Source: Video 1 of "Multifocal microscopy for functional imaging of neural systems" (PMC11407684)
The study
The authors build a microscope add-on (a diffractive grating plus colour-correcting optics) that places nine focal depths side by side on one camera, so a volume is recorded in a single exposure. They try it on neural cultures, zebrafish larvae and other samples.

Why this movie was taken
It is the live-animal test of functional imaging. A Tg(HuC:GCaMP5G) zebrafish larva, embedded in agarose, expresses the calcium sensor GCaMP5G in neurons throughout the nervous system (brighter when calcium rises). It was treated with 0.25 mM 4-AP, a potassium channel inhibitor, to induce network hyperactivity. The 3 by 3 panels show the same field at nine depths, recorded simultaneously; the matching figure gives 17 µm between depths and describes the midbrain and part of the forebrain. The order of depths is not labelled. Grey is the background fluorescence image; pseudocolour (bar 0 to 0.90, black-red-yellow-white, unit not stated) is signal after subtracting the average image, spatial smoothing and weak thresholding. No clock or scale bar is printed; the frame interval is not stated. Each panel is about 0.5 mm wide if, as the spacing implies, the 10× objective was used.

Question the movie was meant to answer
Where, at which depths and when do calcium signals change in the larva's brain?

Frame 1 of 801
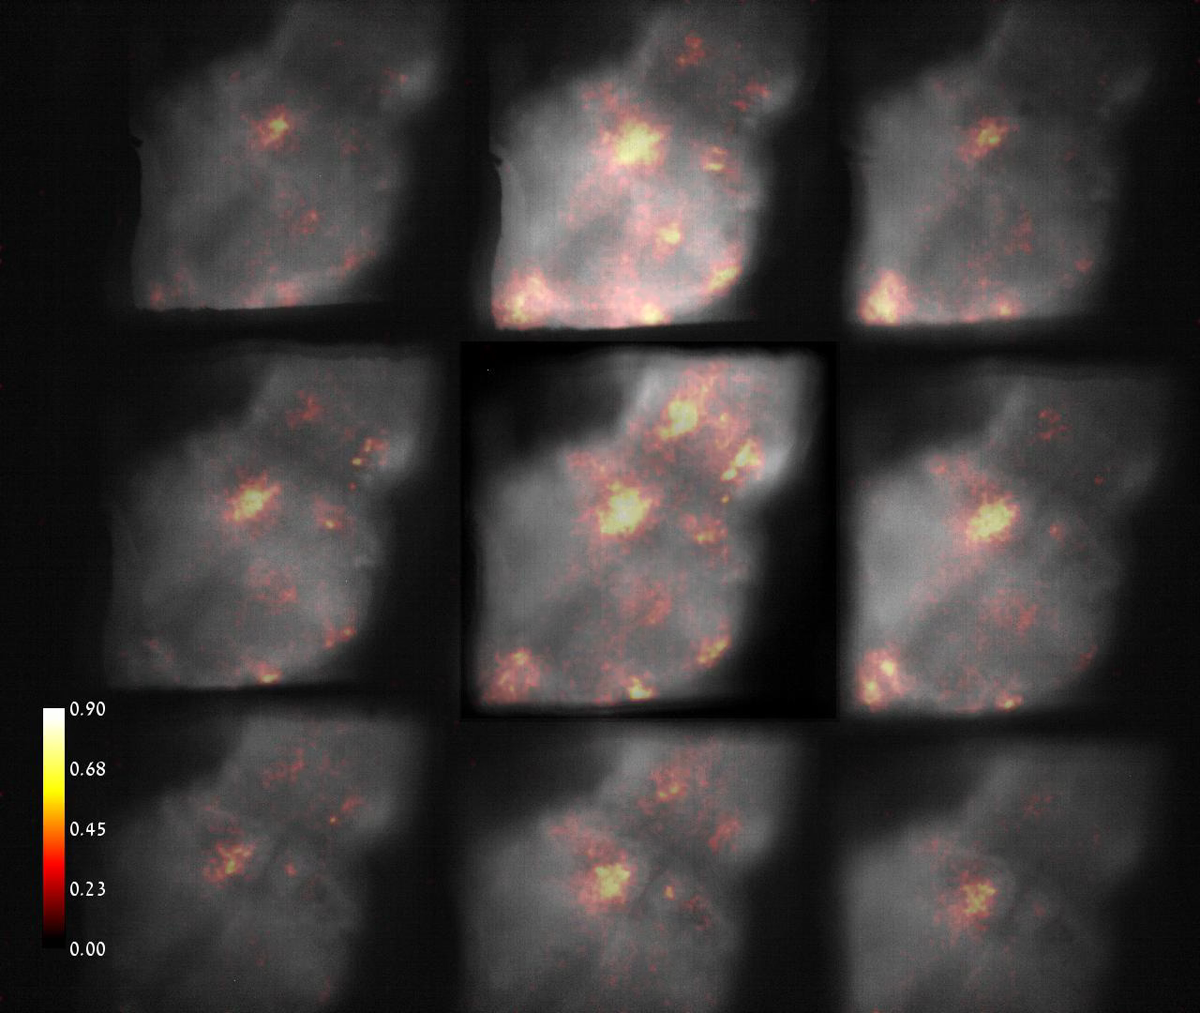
The larva's midbrain, probably the broad rounded mass, and part of its forebrain, probably the narrower lobe beyond the constriction, are packed with neurons expressing GCaMP5G under the HuC promoter. When a neuron fires, voltage-gated channels admit calcium, which binds the sensor and brightens it; the rise outlasts each spike, so the signal reports recent firing rather than single spikes. Potassium currents normally end each spike and, with inhibition, limit how far excitation spreads. By blocking some potassium channels, 4-AP is known to prolong spikes and increase transmitter release, pushing connected neurons toward synchronous bursts. The recording asks where and when such bursts arise.

The brain is already active, but in patches: calcium is above its time average in a strong cluster near the constriction, in smaller forebrain foci, and in patches along the far side of the midbrain, partly where it meets the edge of the recorded field, while much of the tissue between stays near or below average. The patches are many cell bodies wide, so they probably reflect local populations firing together, including their neuropil. The main cluster appears at all nine depths, although out-of-focus light could carry one source into several planes. Because the average was subtracted, steadily active neurons would be hidden, and one frame cannot show whether these foci are rising, falling or linked.

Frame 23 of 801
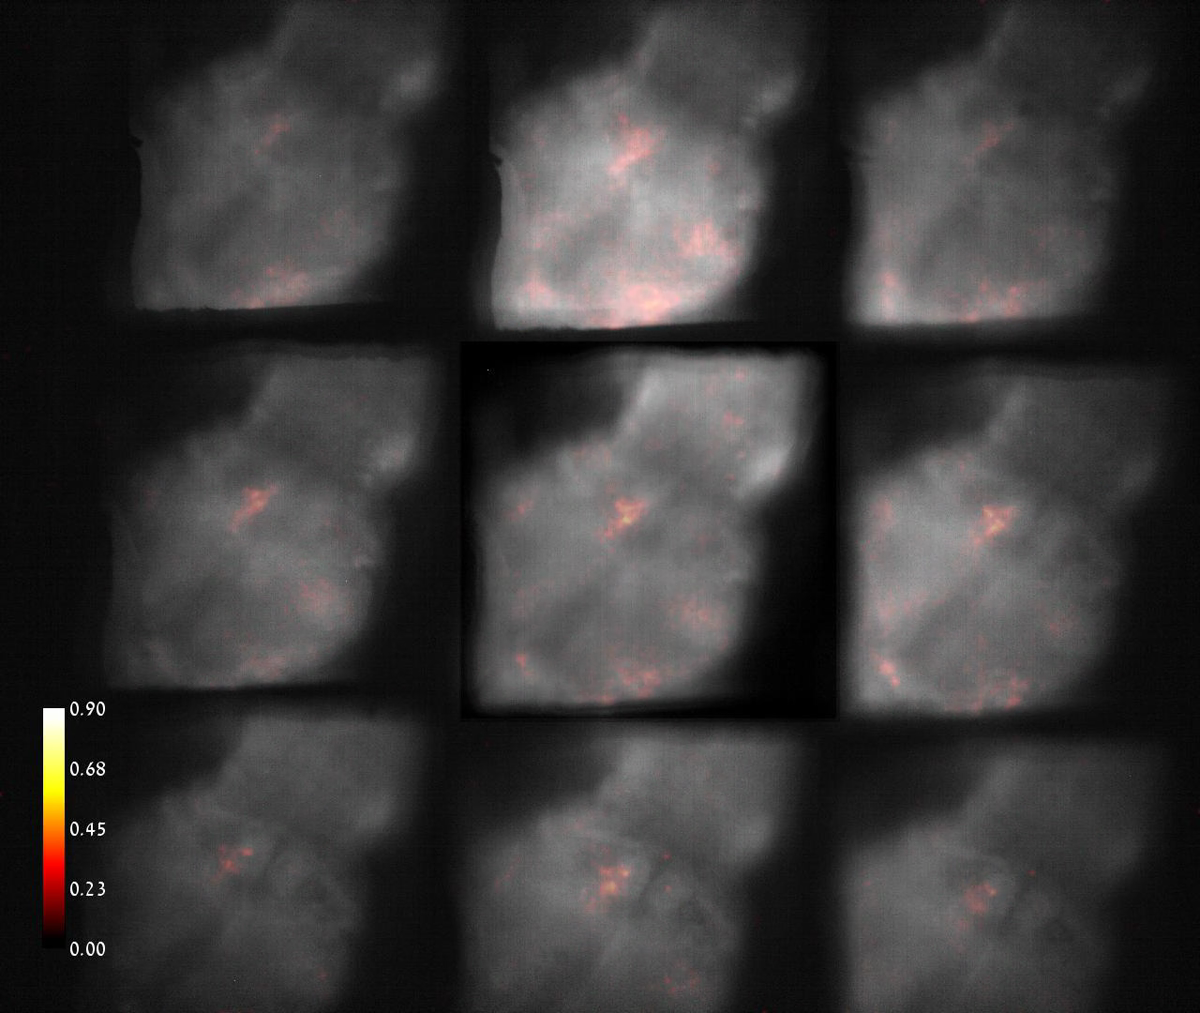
The larva's brain lets one bout of activity subside, fires a second one that is weaker in the forebrain but stronger in the midbrain, then quiets again. The opening foci were already falling: forebrain calcium is nearly back to average by frame 8, as expected when firing stops and pumps clear calcium from the neurons. By frame 12 the forebrain foci have relit together with a midbrain patch near the lateral margin and another at the field's edge. That shared timing suggests coupled circuits or a common input, but the order of recruitment is not resolved.

The midbrain activity does not simply repeat the first pattern. By frame 16 its marginal arc has given way to a compact patch farther in, so different neurons probably joined in sequence, while the forebrain was already fading. The cluster near the constriction dips by frame 9, rises slightly with the bout, then shrinks gradually and outlasts the forebrain foci, perhaps through continued firing or a larger calcium load. At frame 23 it persists weakly at all depths, alongside dim activity on the far side of the midbrain.

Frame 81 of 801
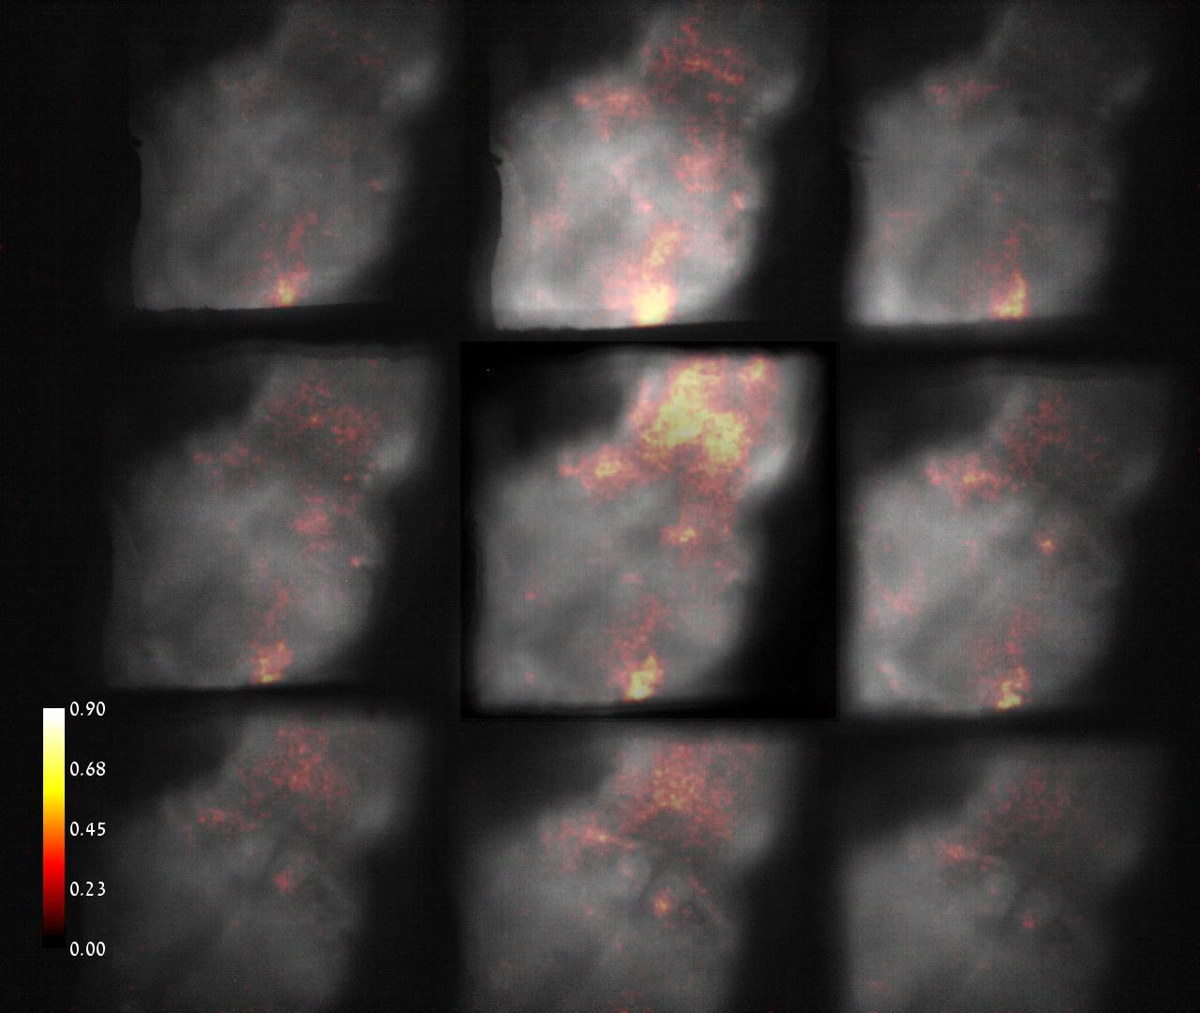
The brain passes from near-quiet through a local midbrain event with a small forebrain echo, then ignites a large burst in the forebrain. The cluster near the constriction keeps fading. Where the midbrain meets the field's edge, neurons flare around frames 45 to 53 and then fire intensely, with calcium climbing to a peak near frame 67 as activity extends inward as a strip; this focus may continue outside view. The slow build-up probably reflects neurons recruiting one another while 4-AP weakens the potassium currents that would curb them.

A patch on the other lateral side of the midbrain lights at frame 59 and a few forebrain foci at frame 63. All of these fade again by about frame 77, so the first forebrain response stalls. The forebrain then re-engages fast: it is faintly active everywhere at frame 79 and a broad strong territory at frame 81, joined by patches around the constriction, while the edge focus is far below its peak. No continuous active path links them, so long-range axons or a common input fit better than cell-to-cell spread, and the falling edge focus is an uncertain driver. The forebrain signal is strongest at one depth, whereas the edge focus is strong at several; three depths do not show that part of the midbrain.

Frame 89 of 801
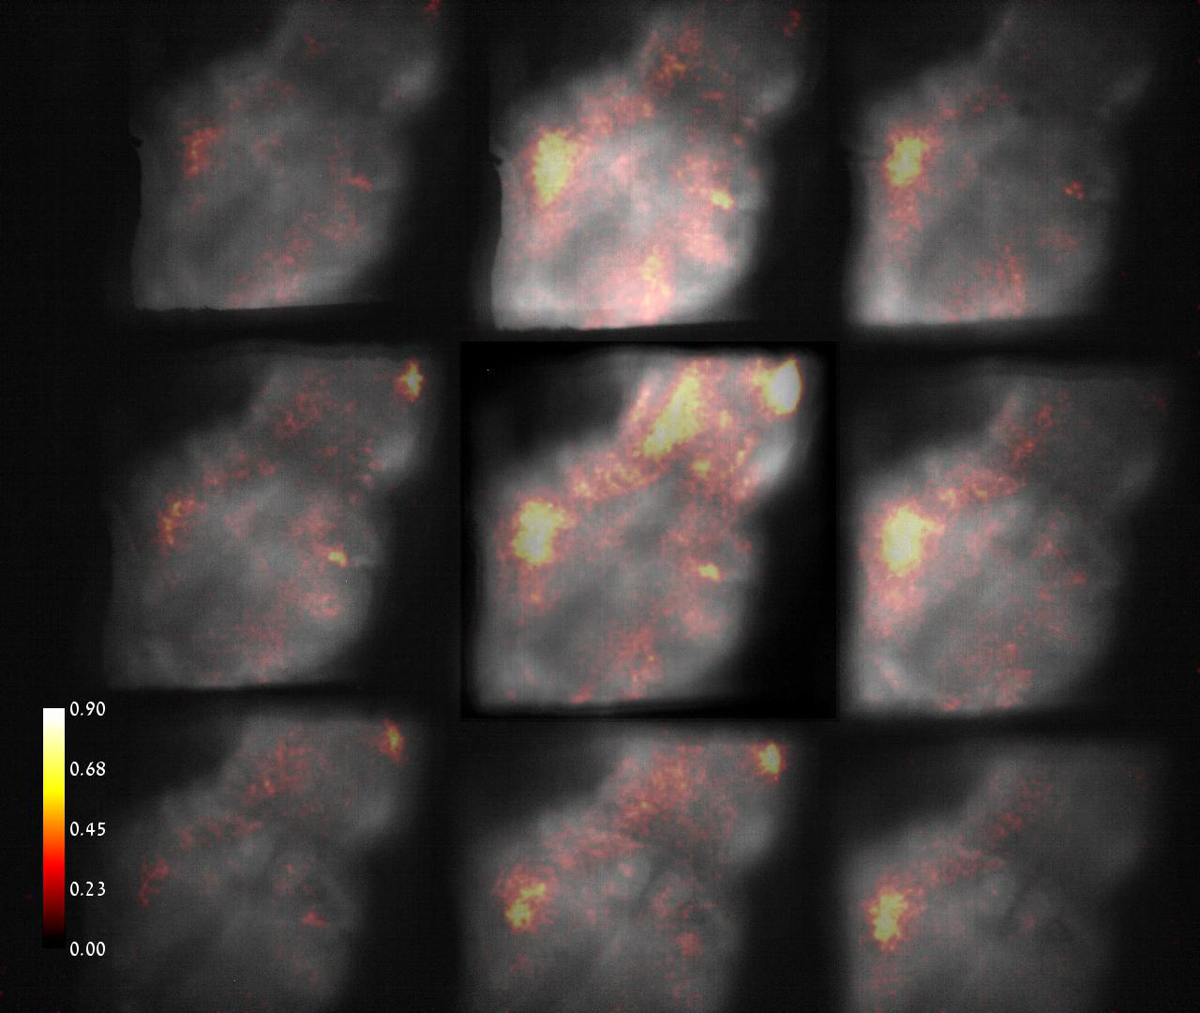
The burst shifts territory: neurons along one lateral side of the midbrain fire hard while the earlier sites subside. Calcium there is diffusely raised by frame 84 and concentrates into an intense focus by frame 88, so this population was probably primed by weaker input before firing together. The midbrain focus at the field's edge meanwhile dims and spreads, and the broad forebrain territory, largest near frame 84, shrinks to an elongated band as calcium clears unevenly.

A compact group at the forebrain's far tip, perhaps olfactory, ignites by frame 84 and stays intense. It is strong at four depths but faint at two where the lateral midbrain focus is strong, so the two sources probably lie at different depths. Successive recruitment with local shutdown suggests that inhibition or fatigue still limits each population despite 4-AP.

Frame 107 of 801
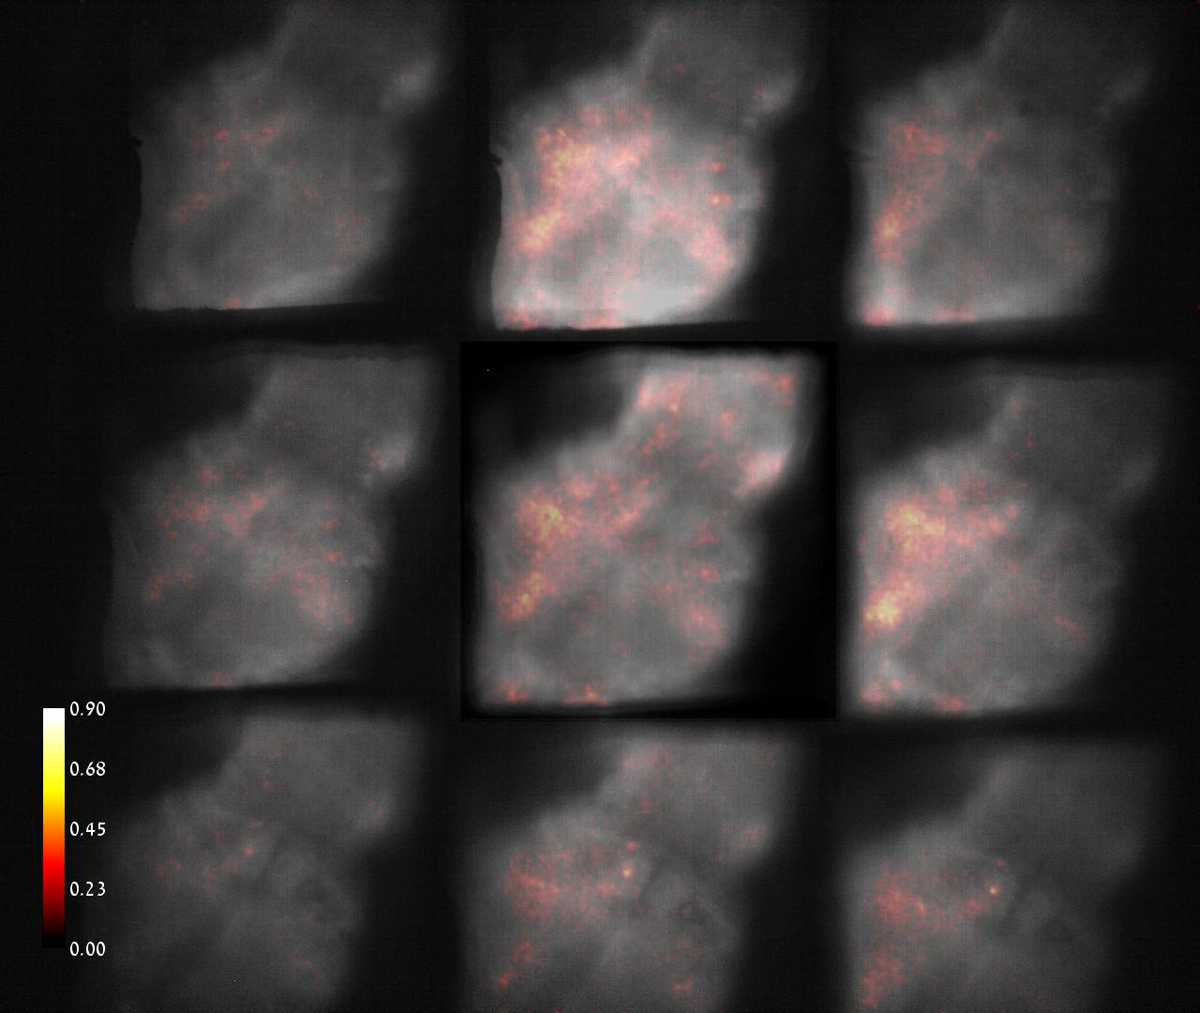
The burst first fills in the forebrain and its border with the midbrain, then ends there almost together. Through frame 98, neurons on the other side of the forebrain join the elongated band, perhaps its opposite hemisphere, and a chain of patches lights up between the forebrain and the lateral midbrain focus. The tip group is already fading. Between frames 101 and 107, calcium drops sharply across the forebrain, the tip and the chain, falling from three quarters to one quarter of its peak in about four frames, much faster than the early cluster's fade. Such a shared stop suggests that firing ended network-wide, probably through inhibition, transmitter depletion or inactivation, though thresholding may sharpen it.

The lateral midbrain lags slightly. By frame 101 activity extends along that side, away from the forebrain, and by frame 104 its far end outshines the original focus, consistent with local spread between neighbouring neurons. This strip is strongest at the depths that carried the original focus. By frame 107 it too is falling, leaving diffuse midbrain activity and weak foci at the field's edge.

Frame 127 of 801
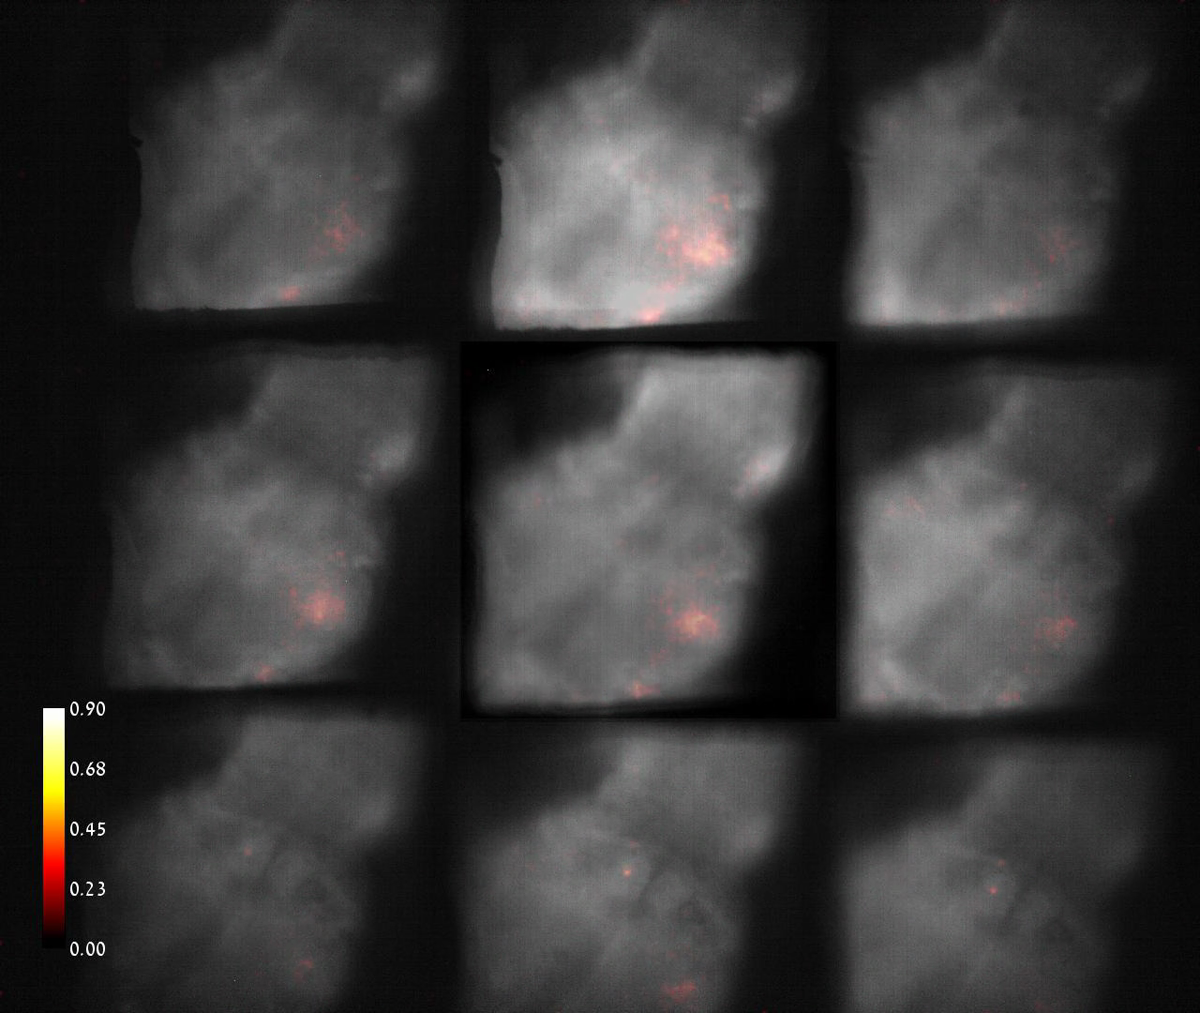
The midbrain winds down the large burst, then restarts firing on its opposite side, probably the other hemisphere. Calcium in the strip along the first side has mostly cleared by frame 113, only a few frames behind the forebrain's stop, while the inner midbrain nearer the constriction takes until about frame 119. Small groups still flare during this decline: one at the opposite midbrain margin and the forebrain's tip group, which dims at frame 107 and brightens again to about frame 112, then fade.

The new focus is a rekindling: neurons on that opposite side were moderately active at frames 107 to 110 and dimmed by frame 117. They brighten again by frame 124 and intensify by frame 127, along with a patch at the field's edge, while most other tissue is quiet. Local excitability probably recovered enough to reignite there, or commissural or out-of-view input drove it.

The two sides differ in which depths show them best, so the active populations probably lie at different depths, or the head is tilted.

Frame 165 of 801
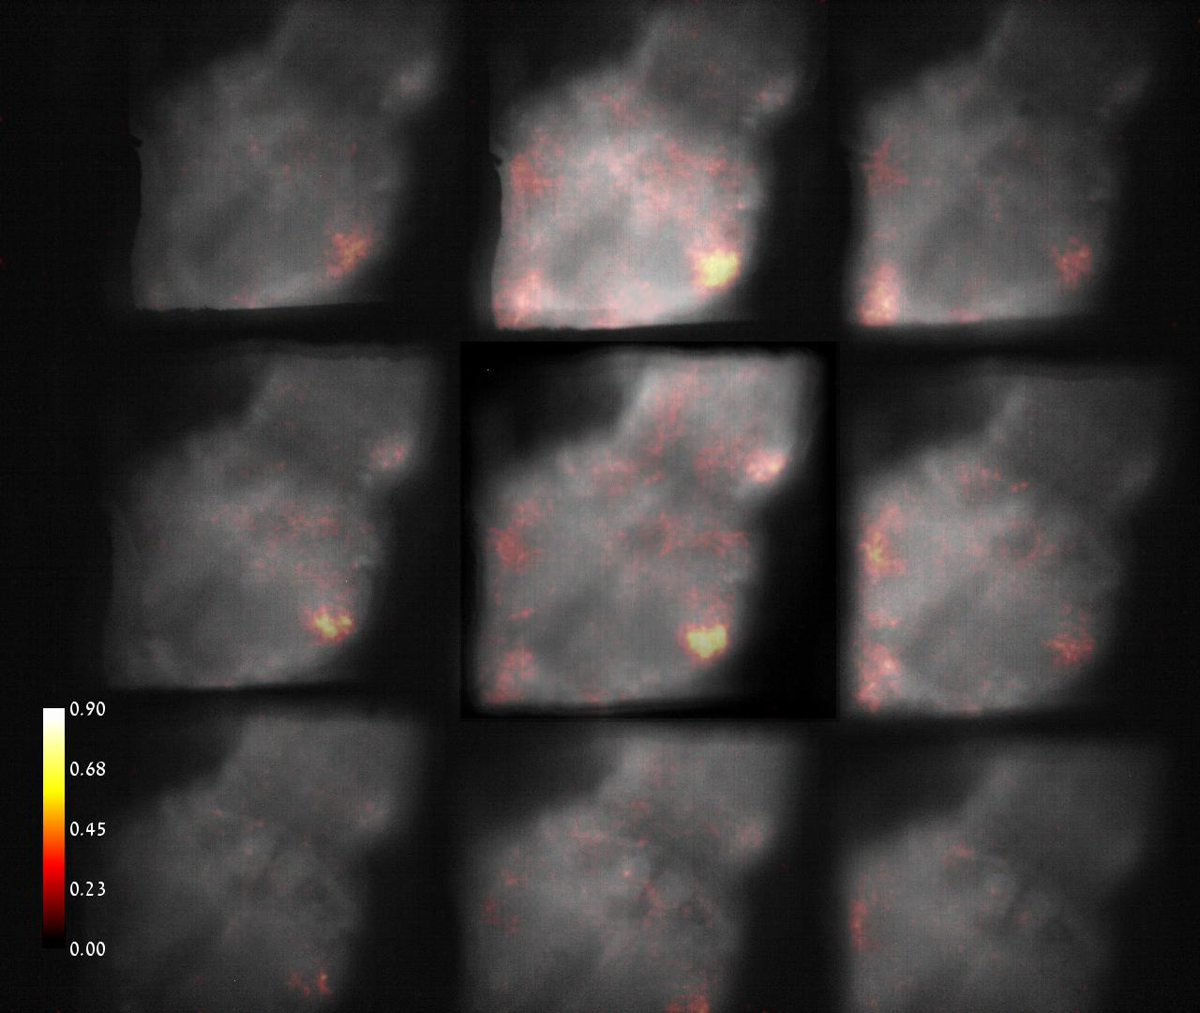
The rekindled side of the midbrain fires a full local burst, then activity moves outward within it, and the forebrain briefly joins. Its main focus and the patch at the field's edge brighten by frame 133 and form a nearly continuous band around frame 140. By frame 146 the inner neurons are fading, leaving an arch. By frame 152 the edge patch has largely subsided, and a compact focus near the lateral margin takes over, still strong at frame 165. Firing at the front with shutdown behind it fits local excitation followed by inhibition or fatigue.

The opposite side activates near the forebrain by frame 146, then farther away by frame 152 and near the field's corner by frame 165, much like the earlier strip. Commissural drive could explain this delay. At frames 153 to 157 both forebrain territories and sites beside the constriction show a distinct calcium rise, which falls back close to average by frame 163; the network engaged but did not sustain firing. At frame 165 weak rises reappear through the forebrain and midbrain, so a new attempt at recruitment may be starting.

